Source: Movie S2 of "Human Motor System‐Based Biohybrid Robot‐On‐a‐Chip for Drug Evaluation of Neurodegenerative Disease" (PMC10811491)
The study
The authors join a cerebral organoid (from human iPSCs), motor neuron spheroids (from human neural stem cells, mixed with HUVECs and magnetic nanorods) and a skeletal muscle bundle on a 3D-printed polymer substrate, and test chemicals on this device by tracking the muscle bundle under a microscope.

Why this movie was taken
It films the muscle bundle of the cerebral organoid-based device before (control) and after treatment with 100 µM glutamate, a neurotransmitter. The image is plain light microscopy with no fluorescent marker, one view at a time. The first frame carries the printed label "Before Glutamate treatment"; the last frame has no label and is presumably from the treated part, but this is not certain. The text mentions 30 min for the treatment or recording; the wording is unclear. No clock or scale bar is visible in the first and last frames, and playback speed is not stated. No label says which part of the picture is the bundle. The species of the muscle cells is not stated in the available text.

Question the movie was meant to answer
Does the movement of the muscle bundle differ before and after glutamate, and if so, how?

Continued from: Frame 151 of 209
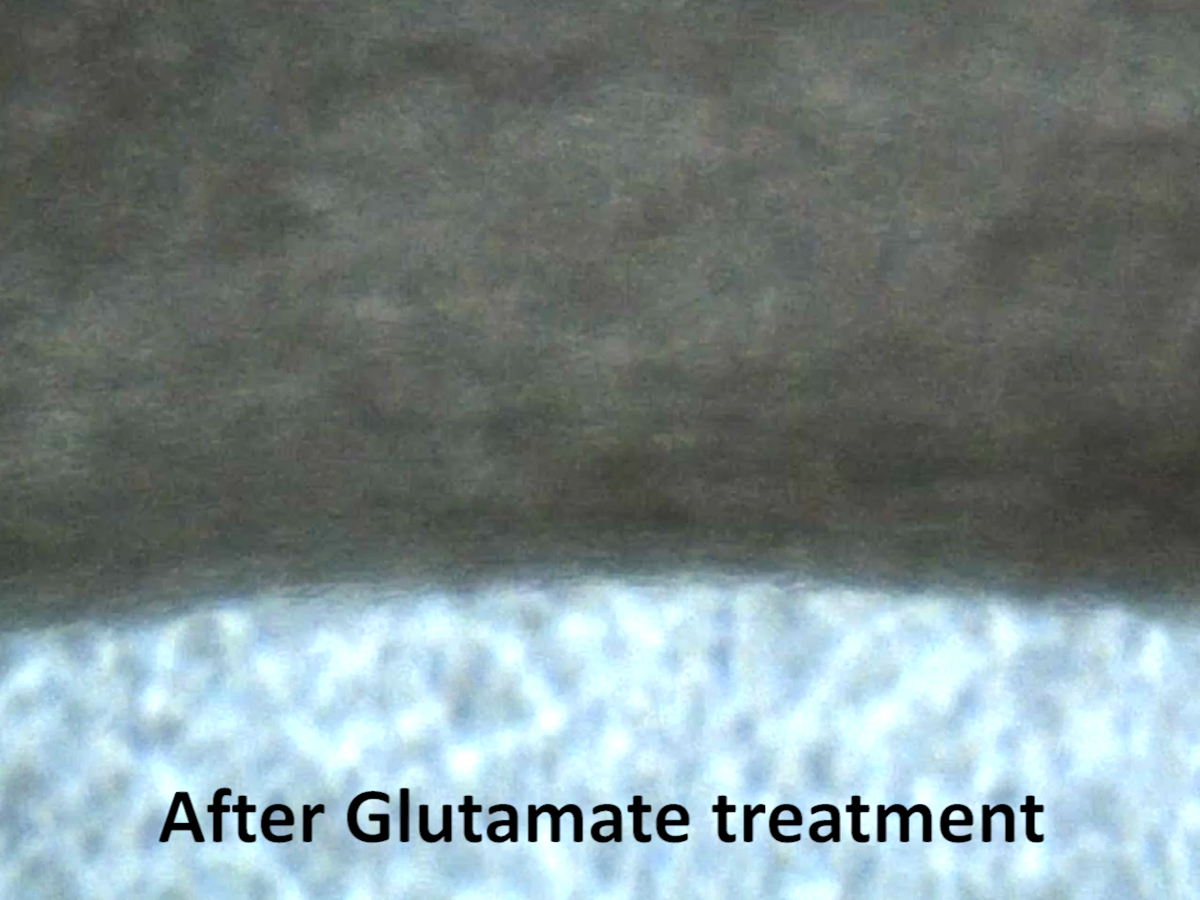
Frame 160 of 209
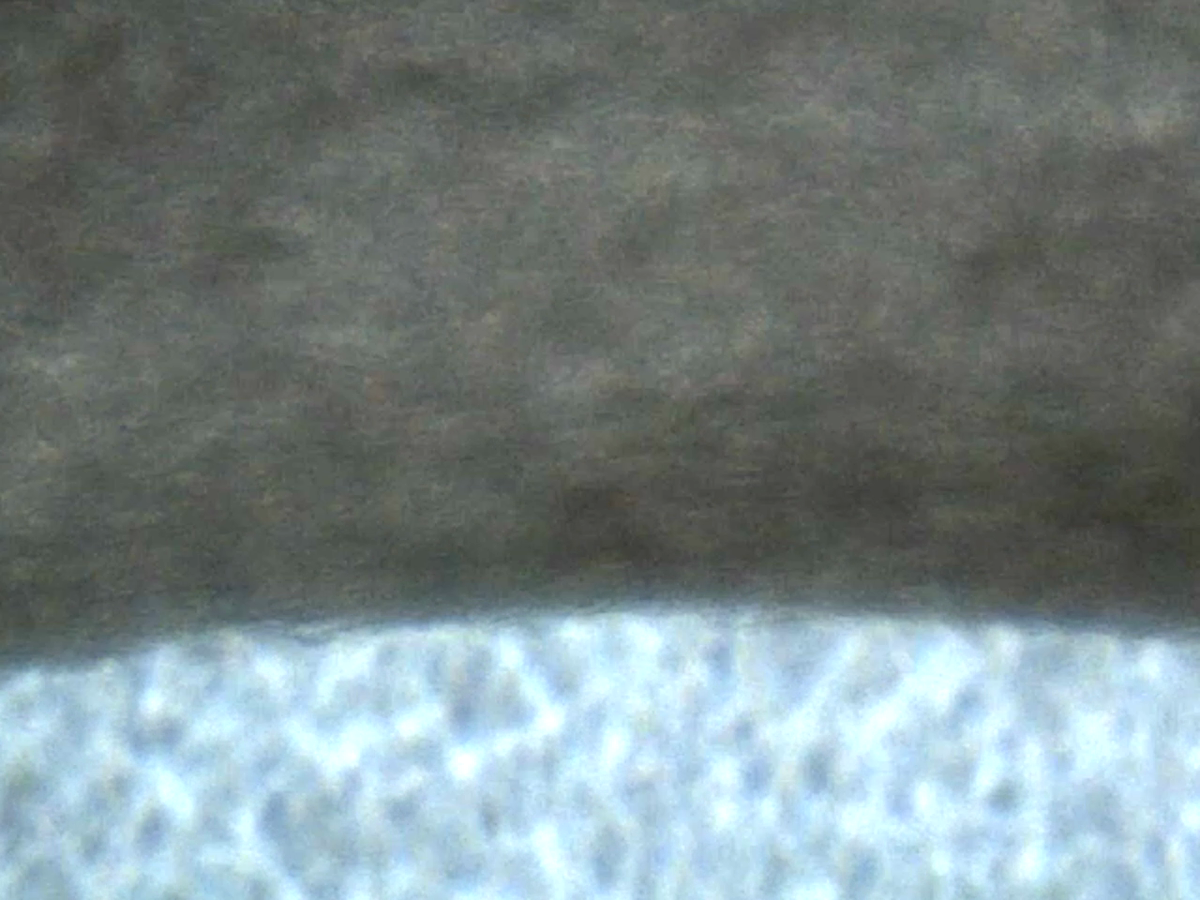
The glutamate-treated bundle probably keeps twitching, and two large outward strokes show no sign of fatigue or silencing. Its border and internal patches are inward at 151 and 153, jump outward within one frame at 154, are back inward from 156 to 159, then jump outward again at 160. The speckles stay fixed and match across the caption's disappearance, so this is almost certainly the same treated recording.

The patches again slide lengthwise with each outward jump. At 160 tissue near the border travels about a third farther than tissue deep inside, and one end of the view farther than the other, so this stretch tilts and spreads slightly as it is carried. I find no shortening along the fibres here. Firmer anchoring of the deeper tissue could explain that. The inward positions coincide closely and last for several images, while each outward position is gone by the next. This favours inward as rest, set by elastic tension, and outward as contraction, although unseen strokes could hide between images.

Similar stroke size would fit similar groups of myotubes being recruited each time, perhaps by glutamate-excited motor neurons. Spontaneous firing or vibration remains possible.

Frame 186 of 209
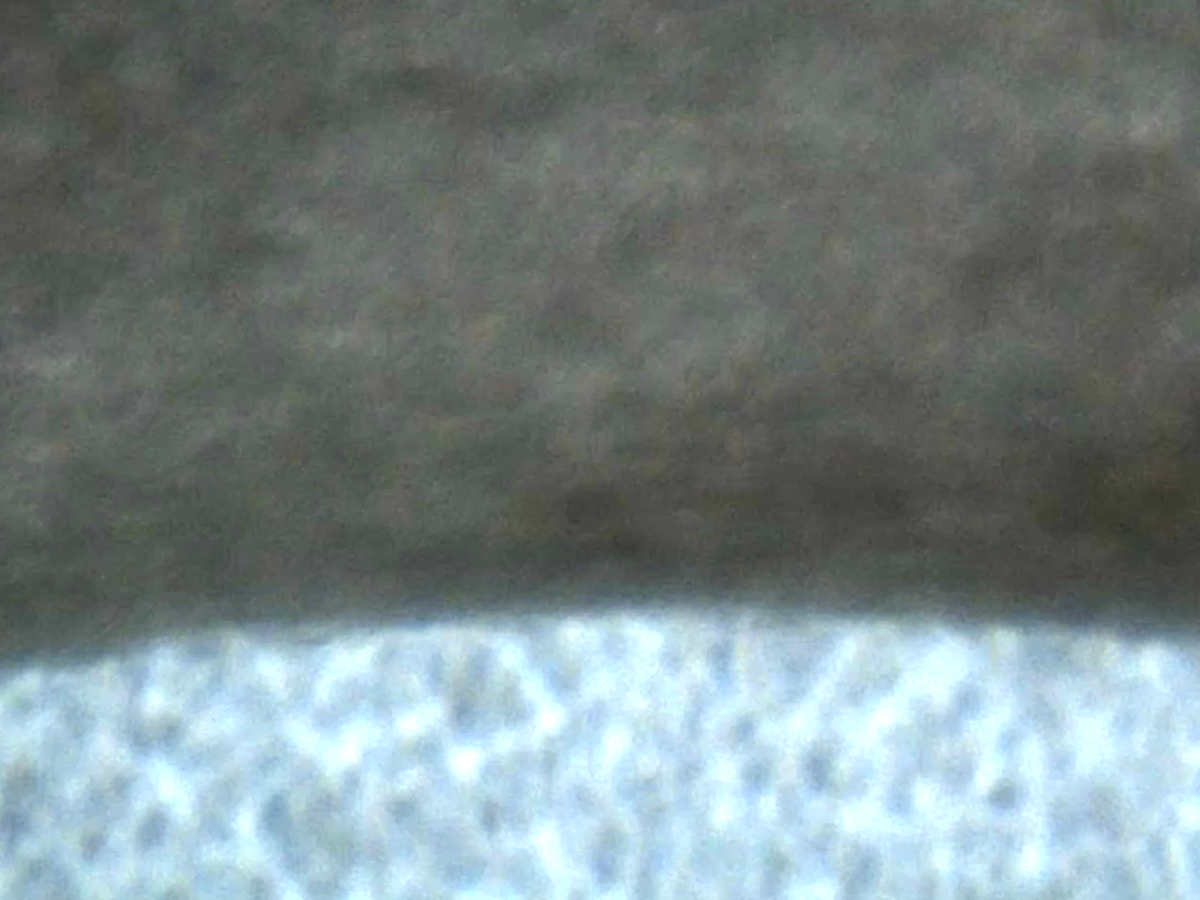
The glutamate-treated bundle is still cycling, probably by twitching, with no sign of fatigue, contracture or silencing. From its outward position at 160 the border is inward again by 162, then swings outward at 166, 171, 177, 180, 183 and 186, returning inward each time. Internal patches slide lengthwise with each swing while the background speckles stay fixed. Tissue near the border travels farther than deeper tissue, for example in the return from 177, so this stretch is carried with some tilting and spreading.

The outward positions lie close together, and so do the inward ones. Similar groups of myotubes could be recruited each time, with matrix elasticity resetting the tissue between strokes. A much smaller outward shift at 163 may be a weak stroke. Up to 177 the tissue stays inward for two or three successive images between strokes and outward for only one, which supports inward as rest. From 177 the strokes bunch closer together. At 186 the tissue is smeared obliquely against a crisp background, so it was probably still moving during exposure.

The bunching could be burst-like motor neuron drive under glutamate, but movement between images may be missed, and spontaneous firing or vibration would fit too.

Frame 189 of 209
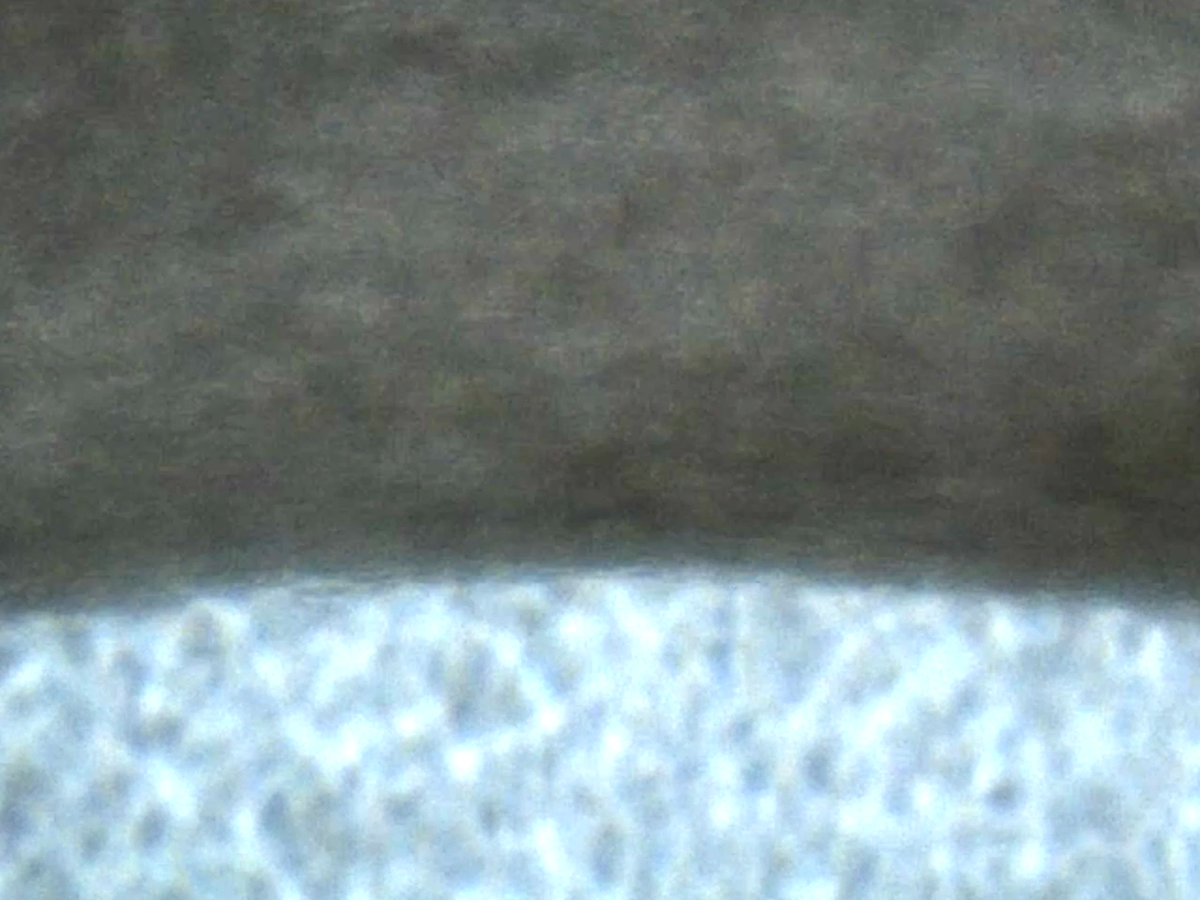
The glutamate-treated bundle makes another large inward swing, probably part of the same twitching, but this time its sideways and lengthwise movements come apart. By frame 188 the border and internal patches have moved well inward over the fixed background speckles, with the usual lengthwise slide. One frame later the patches have slid almost all the way back along the fibre axis, by nearly the same amount everywhere, while the border edges slightly farther inward. One end of the view moves inward more than the other, so the bundle also tilts a little.

Repeated travel along one oblique path is therefore too simple a picture. Myotubes at the two ends could be pulling at slightly different times, or elastic attachments could recoil faster lengthwise than sideways; external vibration of a loosely held bundle could also trace such a loop. The patches keep their spacing along the fibres, so this stretch still shows no clear local shortening. The activity continues without silencing, but its neural origin remains unproven.

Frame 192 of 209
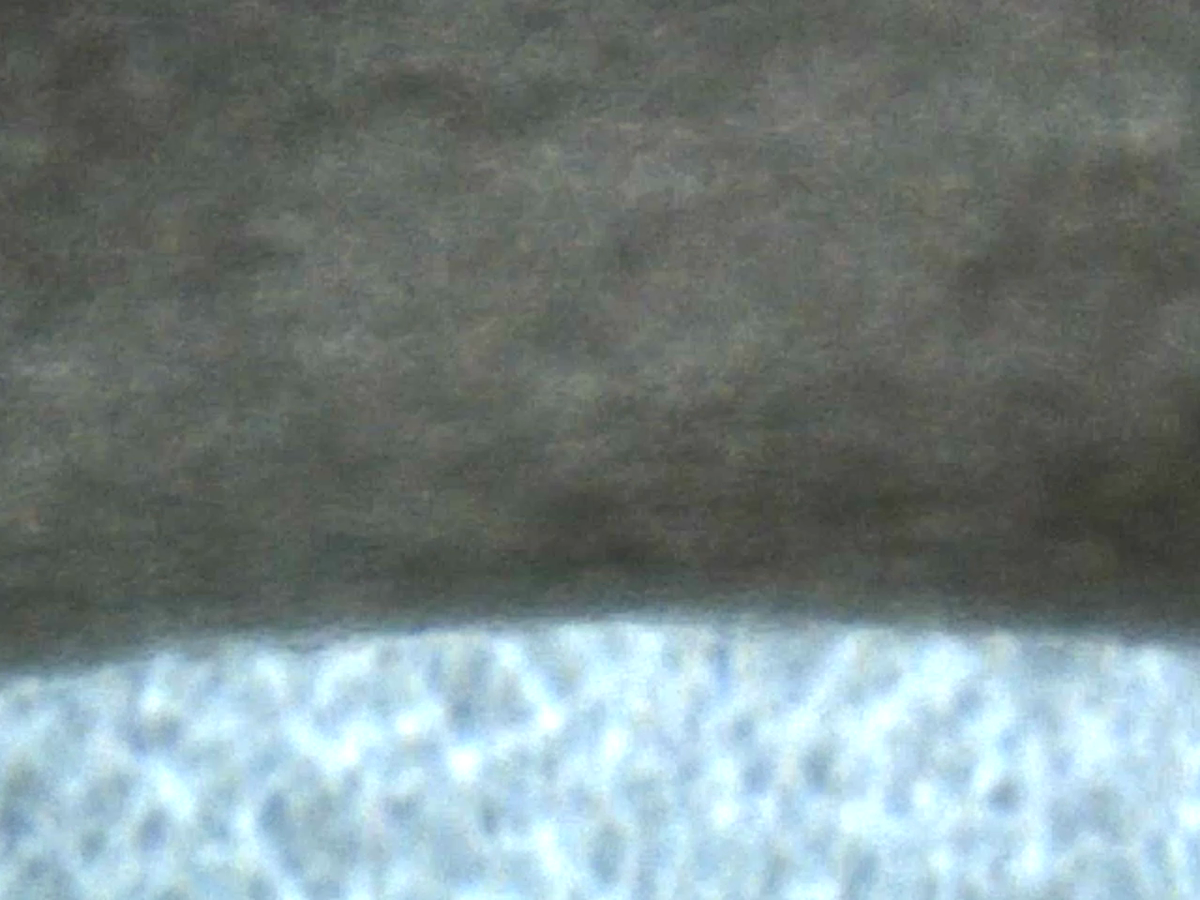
The glutamate-treated bundle snaps outward again within one frame, probably continuing its twitching, after an inward phase in which it moved almost purely along the fibres. Between 189 and 191 the border stays at nearly the same inward position over the fixed background speckles. Patches near it and deeper inside slide lengthwise together by about 2% of the view's width, as far as in a full stroke, more than undoing the slide at 189. By 192 the border and patches swing well outward together, with lengthwise travel in the opposite direction.

The lengthwise and sideways movements therefore separate at the inward end but recombine in the outward stroke, which supports two partly independent motions. The lengthwise swing alone is too large to be a minor tug: a group of myotubes toward one end could be shortening and releasing before others join, or the bundle could ring elastically along its axis after the previous stroke. Vibration could do both. The return again argues against contracture, and repeated motor neuron drive under glutamate remains plausible but unproven.

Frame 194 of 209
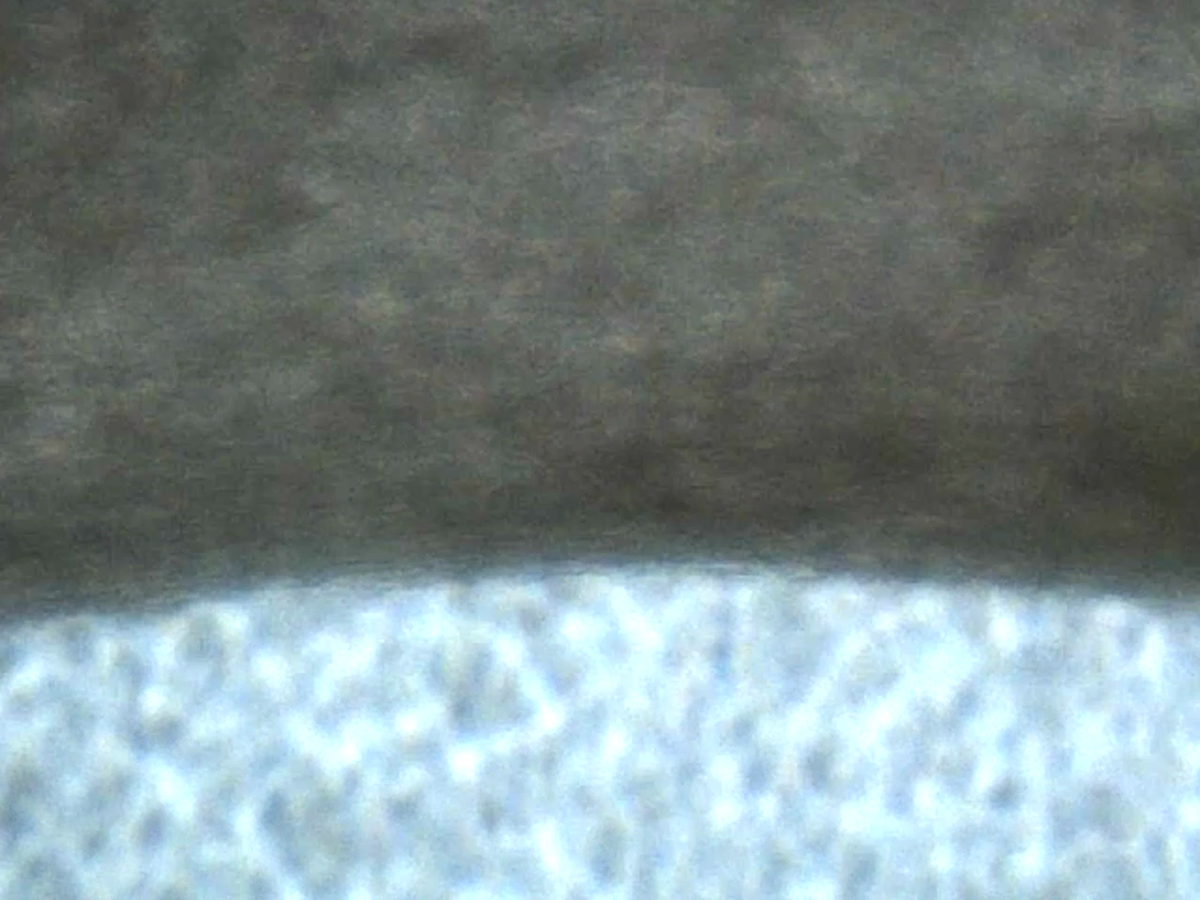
The glutamate-treated bundle gives up its outward position within two frames, which fits another brief twitch cycle rather than a held contraction. Its border swings well inward over the fixed background speckles. Dark patches near the edge and deeper inside move inward with it and slide lengthwise, those near the border slightly farther, so this stretch is again carried largely as a unit without clear local shortening.

The tissue lands almost exactly where it was at 191, both sideways and along the fibres, and the texture is sharp, so it may be near a turning point rather than in mid-swing. This inward point lies a little beyond the usual one. Recoil from a large outward stroke could carry the bundle past its elastic set point, or it could settle there between bursts. The match between 191 and 194 shows that the position repeats, although the path between may differ, since the outward stroke came from the same place.

The muscle remains active under glutamate. Motor neuron bursts, spontaneous myotube firing and vibration of a loosely held bundle all remain possible causes.

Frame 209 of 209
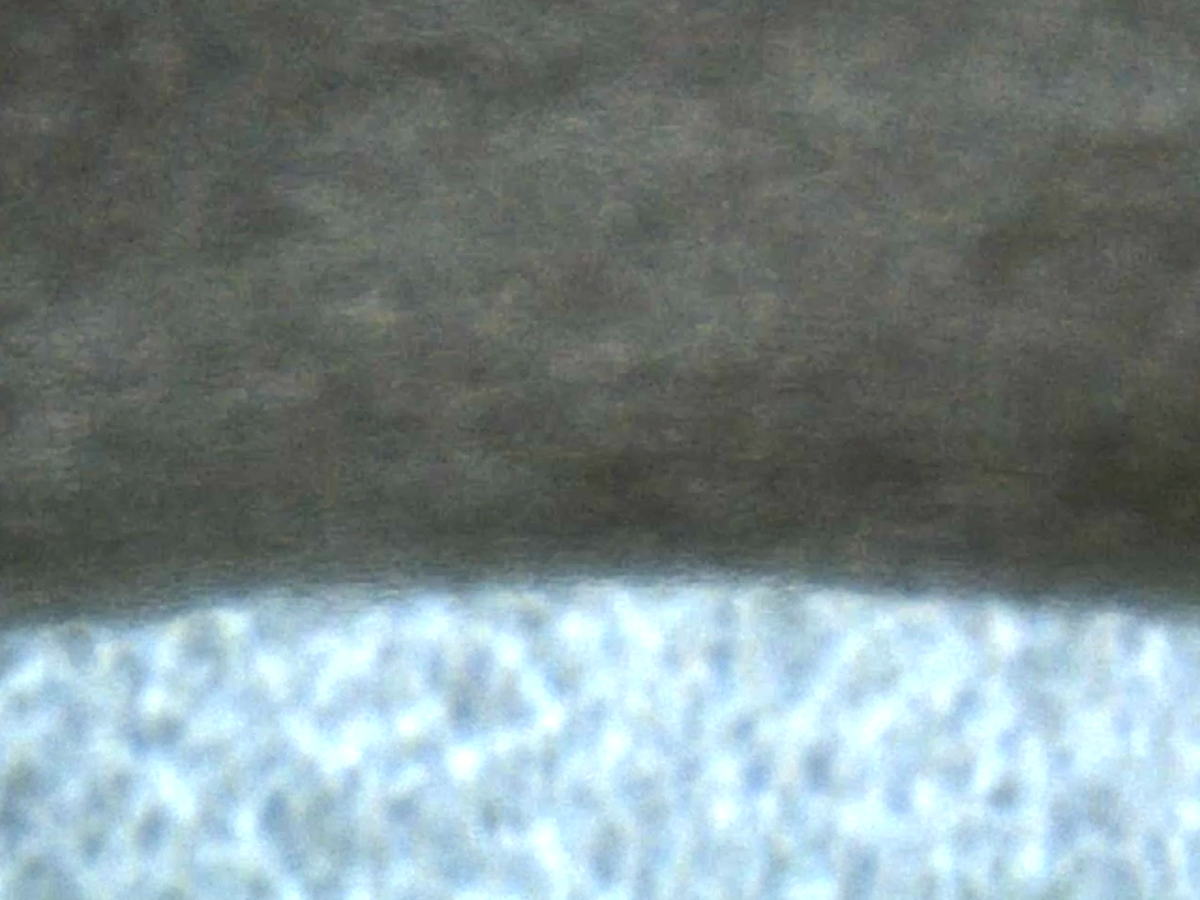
The glutamate-treated bundle keeps twitching, probably, to the end of the movie, though its sideways strokes are now smaller. Its border swings outward at 195, 202 and 205, and more weakly at 208, returning inward each time over the fixed background speckles. These outward positions fall well short of those before, at roughly two thirds of the earlier stroke. The lengthwise slide has not shrunk in the same way: at 202 the internal patches travel along the fibres about as far as in the larger strokes. The movie ends with the tissue near its inward position, between strokes.

The tissue again stays longer inward, from 197 to 200, than outward, which supports inward as rest, with myotubes relaxed under elastic tension. Smaller strokes could mean fewer myotubes firing together, the start of fatigue, receptor desensitisation or depolarisation block reducing the drive, or peaks missed between images; the stretch is too short to choose.

Overall, the treated bundle made strokes about five times larger than the control's constant small movement. That fits glutamate exciting upstream neurons, without excluding spontaneous firing, vibration or differences between recordings.

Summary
The device models a motor pathway: cortical-type neurons should excite motor neurons through glutamate, and motor neurons should release acetylcholine onto myotubes, whose calcium release drives shortening. Only the output, probably the muscle bundle, is identifiable here.

In the control recording (frames 1–108; label gone from frame 50), the bundle was never still. It made small in-and-out shifts in nearly every new image, up to about 1% of the view's width (for example at 61–64 and 84–86), moving as a unit over fixed background speckles.

A separate recording, labelled as treated, was running by frame 110. The bundle jumped inward at 111 and then swung repeatedly: outward at 125, 128, 136, 139, 144, 150, 154, 160 and on to 192. From 150 the tissue mostly stayed inward and made brief outward strokes to similar positions. After 194 the strokes continued (195, 202, 205) but were smaller sideways. Tissue near the border travelled somewhat farther than deeper tissue, with no measurable shortening along the fibres in this stretch, so it was probably carried by myotubes contracting outside the view and reset by elastic recoil.

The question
Partly answered. Movement differs in size: the typical change between successive new images was about five times larger after treatment, and so was the full range of the border's travel. Lengthwise travel was about four times larger. Frames 63–64 show the largest control stroke; 127–128 show the largest treated one, four times as long. The pattern may differ too, since control shifts were evenly spread while later treated movement was brief strokes from a steady inward position. This fits glutamate exciting neurons that recruit more myotubes. In another human co-culture, 50 µM glutamate drove muscle only through motor neurons (PMC6516829).

A rate comparison is not possible: in both recordings the tissue often reverses between successive images, every third stored frame is a repeat, and playback speed and time since treatment are unknown. This is one bundle in two short recordings with different focus and lighting. The study's levodopa movie shows a similar change, from small movement to brief larger strokes, so such a change is not unique to glutamate. Spontaneous firing, vibration and chance variation remain possible, so neither cause nor neural origin is shown.

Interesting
1. Sideways and lengthwise motion separated at the inward end (frames 188–191): the patches slid along the fibres and back by about a full stroke's length while the border hardly moved. The lengthwise direction also differed between early treated strokes. Myotubes at the two ends might fire at different times, or the attachments might differ in stiffness. High confidence in the motion, low in the cause. High-speed imaging of the whole bundle with calcium imaging would test this.

2. Many treated strokes reached similar outward positions (160, 171, 177, 180, 183 and 186), without visible contracture. Similar groups of myotubes may be recruited each time. High confidence in the positions, low in the cause. Force recording with calcium imaging could test recruitment. Blocking acetylcholine receptors with curare, or AMPA and NMDA receptors with CNQX and APV, would test neural drive; muscle alone given glutamate is the essential control.

3. Treated activity was uneven: strokes bunched closer together from 177 to 186 and shrank sideways after 194. This could be burst-like firing, fatigue, receptor desensitisation or chance. Low confidence, given the short stretches. Longer recordings at a higher frame rate with electrodes on the motor neurons, followed by glutamate washout, would distinguish these.

